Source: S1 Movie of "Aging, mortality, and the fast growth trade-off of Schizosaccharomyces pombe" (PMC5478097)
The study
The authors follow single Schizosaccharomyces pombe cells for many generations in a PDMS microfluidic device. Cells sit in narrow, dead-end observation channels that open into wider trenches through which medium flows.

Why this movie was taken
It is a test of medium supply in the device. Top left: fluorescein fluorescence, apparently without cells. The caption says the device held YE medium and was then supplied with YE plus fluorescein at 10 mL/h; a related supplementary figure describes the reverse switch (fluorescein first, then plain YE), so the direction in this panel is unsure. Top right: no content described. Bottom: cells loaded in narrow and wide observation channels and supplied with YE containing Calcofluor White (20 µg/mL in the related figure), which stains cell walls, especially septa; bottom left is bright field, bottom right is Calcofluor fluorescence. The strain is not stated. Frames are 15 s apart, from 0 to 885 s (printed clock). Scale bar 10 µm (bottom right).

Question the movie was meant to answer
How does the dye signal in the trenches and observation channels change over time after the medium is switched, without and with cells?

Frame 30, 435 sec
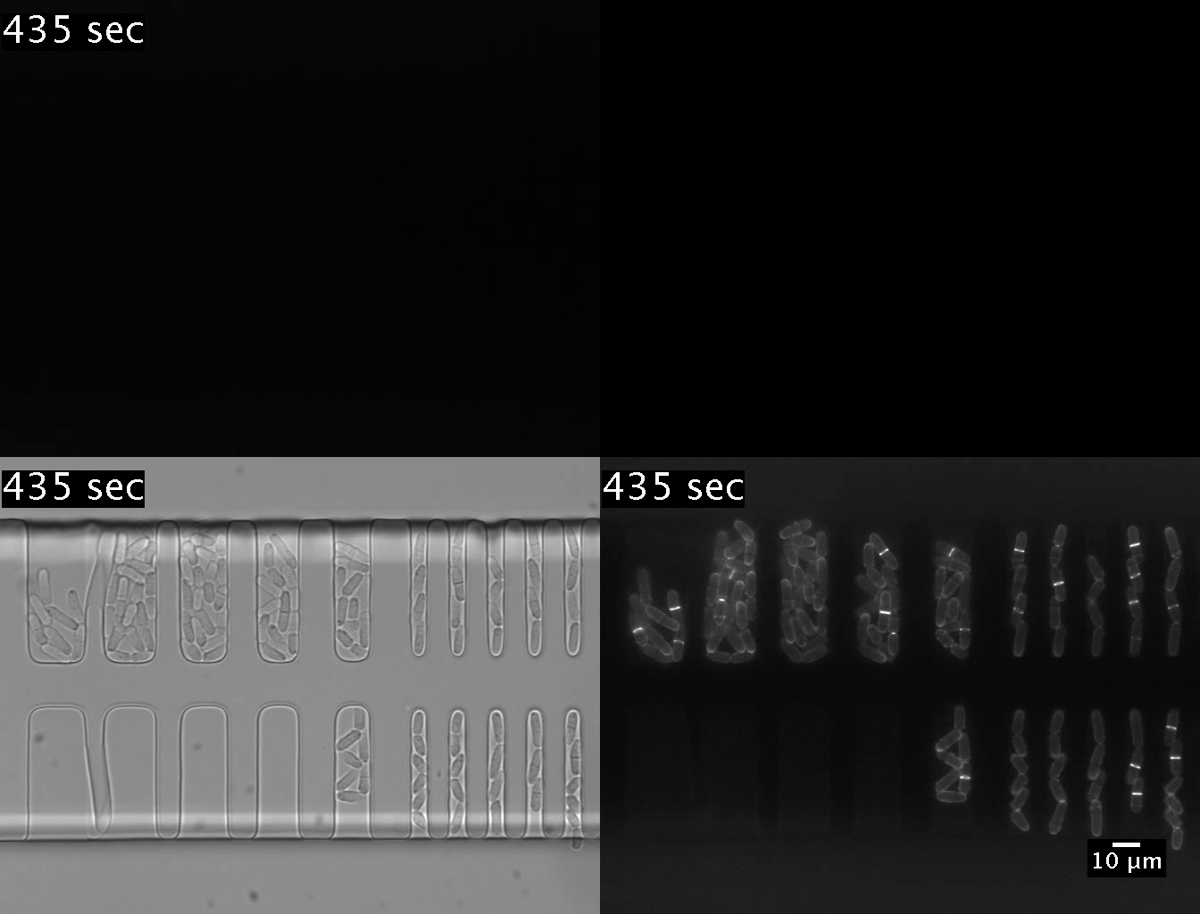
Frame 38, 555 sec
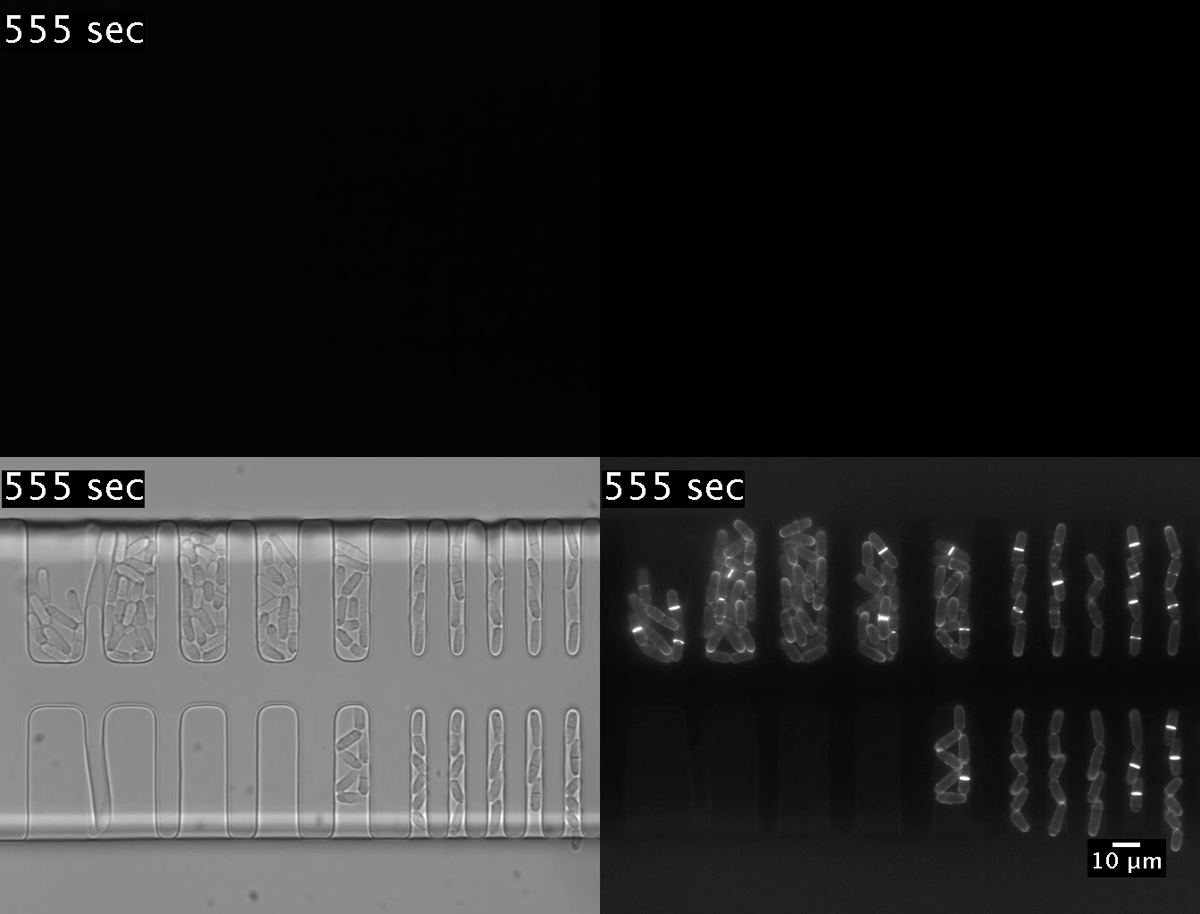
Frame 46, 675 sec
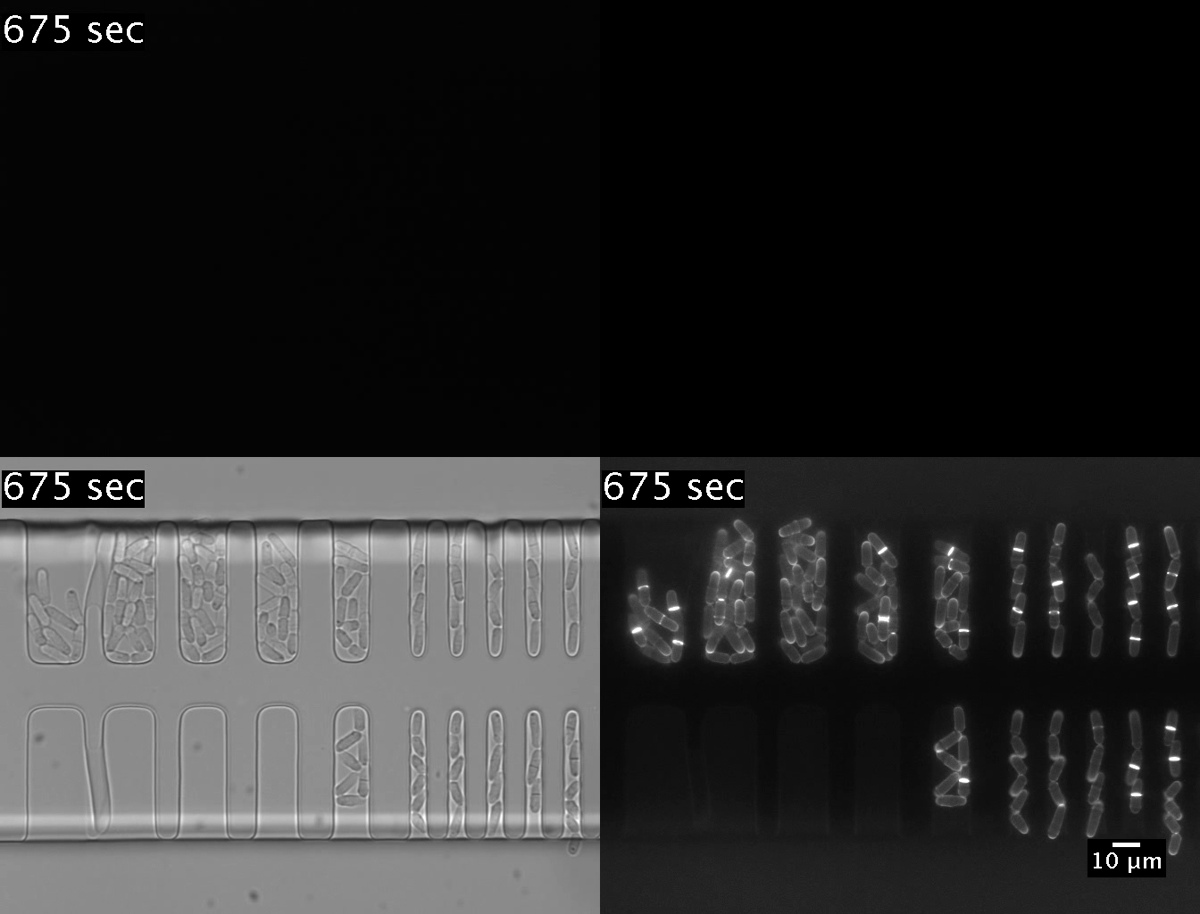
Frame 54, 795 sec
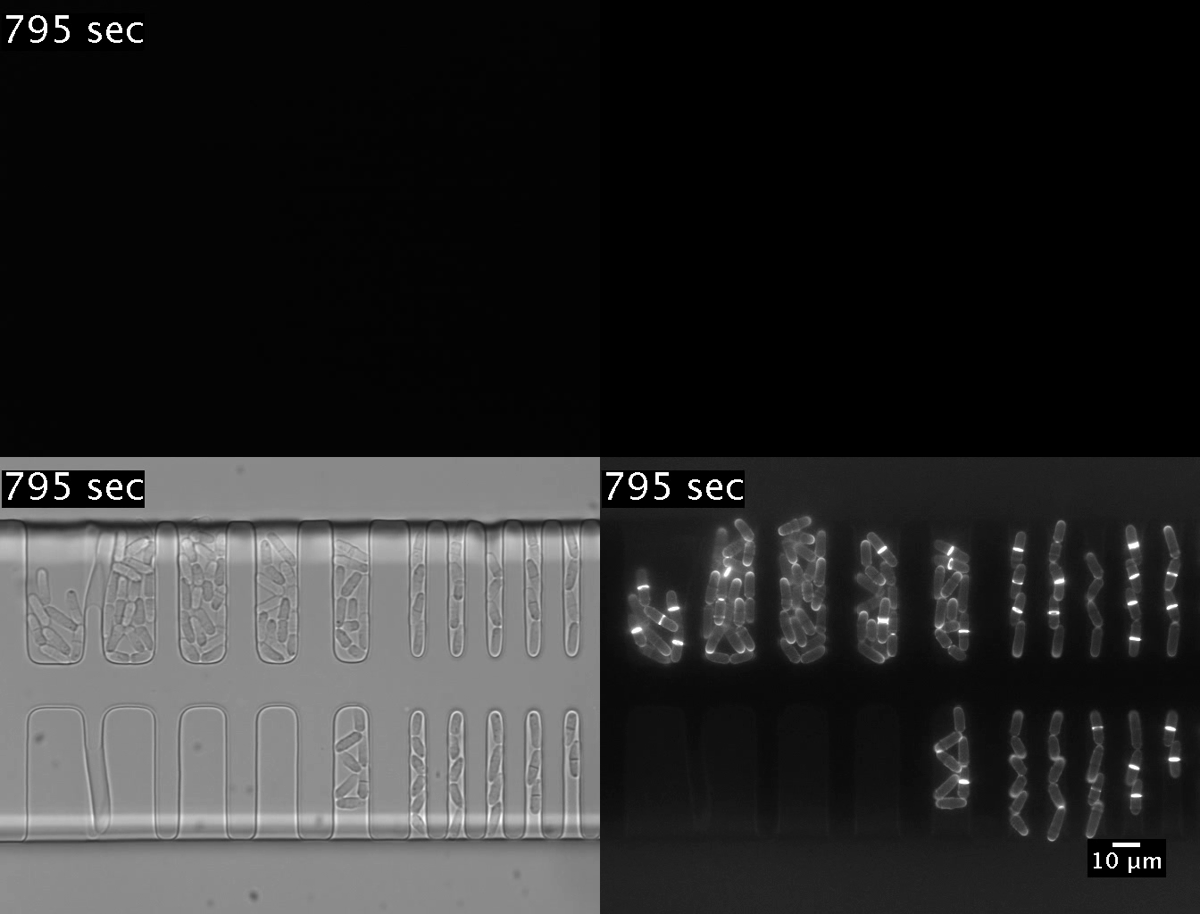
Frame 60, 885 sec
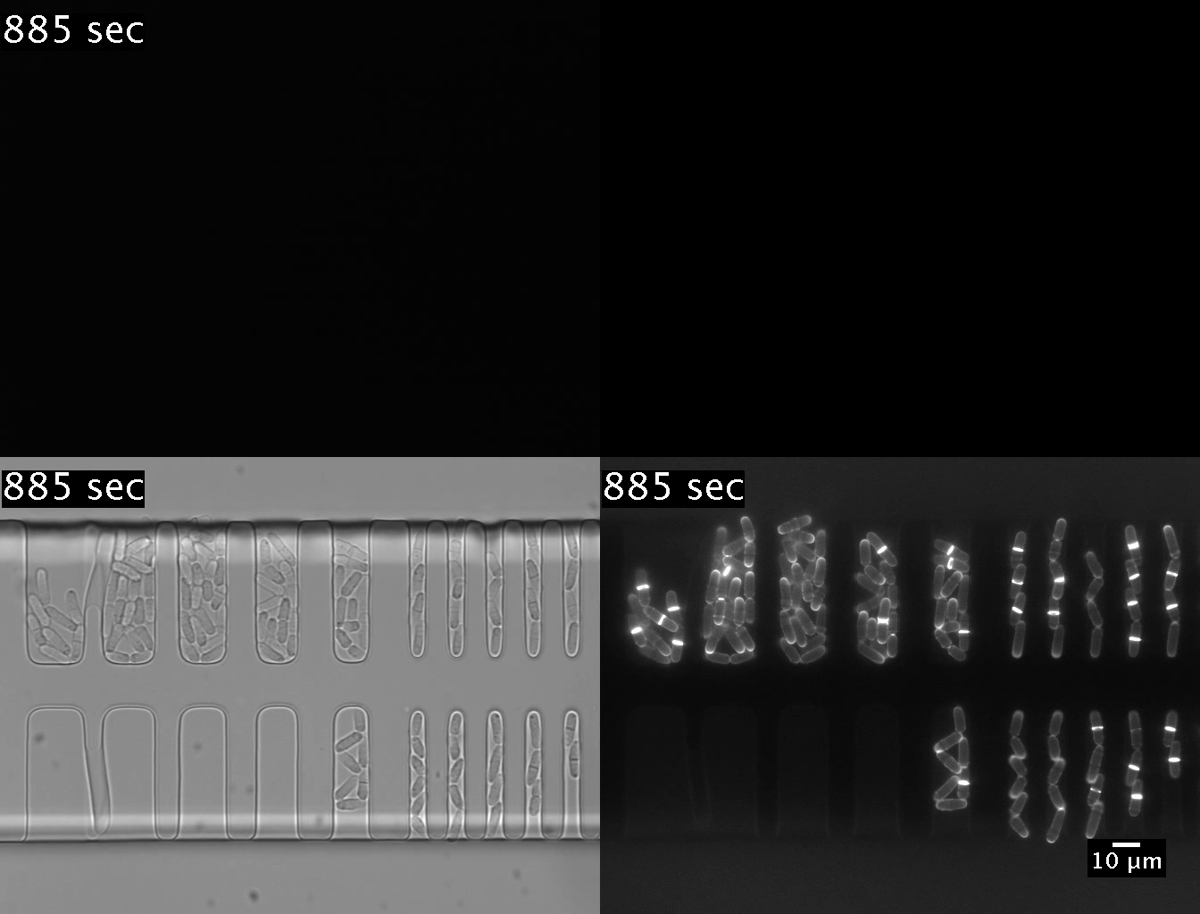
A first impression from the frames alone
Calcofluor band at a mature septum widens in about one 15 s frame, as a possible live readout of the start of daughter separation. Seen: four thin septal bands become thick or blocky within roughly one interval while the dark septal line in bright field fades or bows. Later, two of them show a waist or pale gap. Neighbouring septa do not change at the same time, so dye supply cannot be the cause. Established: septum-digesting glucanases and turgor separate fission yeast daughters. Inference: the switch-like speed suggests a mechanical threshold, where the surrounding wall gives way and the new ends bulge at once. Widening could also mean that buried glucan becomes accessible to dye, or that two stained new ends are now resolved.

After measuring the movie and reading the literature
Fission yeast daughters may start separating suddenly
In 4 of 29 stained fission yeast division walls, and in one more seen before dye arrived, the wall between sisters changed shape within about one or two 15-second frames, probably as the sisters began to come apart.

First, what is missing: rupture, turgor and a mechanical threshold cannot be tested here. That needs faster 3D imaging, osmotic shifts and mutants. I also did not score whether some septa separate gradually.

Fission yeast sisters are divided by a flat septum held inside the mother wall; its edge is digested and turgor rounds the two faces into new ends. The first reader saw four stained septa thicken in one 15 s frame of a movie made to test medium supply.

The observation holds for 4 of 29 kymographed septa. Tracked bands widen by 0.75-1.75 px, about 0.3-0.6 um, at f33-34, f47-48, f51-52 and f57-58. By width alone only two are unmistakable, at 14-20 standard deviations of their own frame-to-frame change; narrow 2 scores no higher than some faint septa without an event, and wide 4 jumps sideways as it steps. Bright field supports them: the dark septal line weakens in the same frame in 3 of 4, and one frame later in the fourth. The largest one-frame drop in six event-free septa is 4.1 units, against 7-12 in those three. Field drift is at most 0.25 px.

A fifth septum switched before the dye. Its line depth was 22-30 for eight frames, then 5, with fluorescence at baseline. So Calcofluor is not required, but this is one case.

I read the steps as the onset of daughter separation (0.85); mechanical failure plus turgor as trigger is inference (0.6). Several results limit this. Narrow 2 does not lengthen, and the other two measured pairs lengthen by only 1-2 px. Wide 4 keeps widening for over a minute. Three other septa reach large widths without any jump, so gradual separation is not excluded and the claim covers only the counted events. Clipped dye totals rise in all four; the unsaturated halo hardly changes at the step but climbs afterwards in narrow 4, so new dye binding remains open.

The source paper uses this field only to show dye reaching channel ends; S2 Fig, which shows this experiment, does not treat separation. The nearest opened paper, Abenza and colleagues, already describes an abrupt flat-to-hemispherical change, models it as elastic, and calls it very short. A likely closer one, Atilgan 2015, could not be opened. Bacteria offer millisecond crack-driven separation, while other yeast work speaks of gradual separation. What is left is a finer time bound and a simple optical marker: a useful detail, not a discovery.

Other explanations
1) Tilt, slip or defocus of the septum. For: single plane; narrow 2 and wide 4 shift sideways by 2-6 px in the same frame. Against: whole-field shifts are <=0.25 px, changes persist, and narrow 4 and lower narrow 4 barely move. About 0.1 as the whole explanation for all four; higher for narrow 2 or wide 4 alone. The decisive 3D test cannot be run.
2) Sudden dye access to buried glucan. For: clipped box totals rise in one frame in 4 of 4: wide 4 7695->8956, narrow 2 9467->11472, narrow 4 8147->12037, lower narrow 4 7738->10837, against small changes in neighbours. Against as sole cause: bright field changes too, and 1 septum switches without dye. The unsaturated sideways halo changes little in the two clearest events (31.3/31.3->32.4/30.1; 23.5/30.4->24.3/30.3), but in narrow 4 climbs to 34.6/33.8 within three further frames. New binding as a contributor about 0.5, unresolved because of saturation; sole cause 0.03.
3) Stress from the medium switch, dye or light. Against: one pre-dye event and staggered single-cell timing. Light and handling are not excluded; there is no unstressed control. About 0.06.
4) Clipping, compression or splicing. Exaggerates width but cannot change bright-field lines in single cells. About 0.02.

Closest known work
Nearest opened: PMC4618311 (Abenza 2015). Same: S. pombe flat septum becomes a near-hemispherical new end after separation, called abrupt, reproduced with an elastic wall model, time scale called very short. Different: 2 min bright-field sampling for shape; no Calcofluor step or 15 s bound in the passages read. What is left as new is only that finer time bound and the Calcofluor and bright-field readout, in 4 + 1 events.
PMC5993333 (opened): 1 min Calcofluor imaging of septum onset; speaks of 'gradual and safe' separation, citing Cortes 2012 (PMC3514033, not opened).
PMC4999543 (opened): millisecond crack-driven separation in bacteria; no yeast mention.
PMC4627367 (Atilgan 2015): not in the open collection, unread; it may already contain the dynamics.
PMC10274794 (opened): yeast turgor; only a citation matched.

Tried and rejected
Whole-field drift or focus as cause: rejected. Fixed-line trace for wide 4: invalid after the jump; re-tracked. Integrated dye: clipped; sideways halo tried instead, inconclusive. Automatic bright-field step search: mostly flushed-out or sliding cells. Candidate step in wide 3 (f34->35) showed no clear septal change; the cell at the bottom of wide 5 (f4->5) moved too much to score. Early narrow-4 tip lengths (31.5 px at f47-48) are edge mis-picks and were ignored. Not done: bright-field scoring of W1d, W1e and W2a, which would show whether separation can also be gradual.

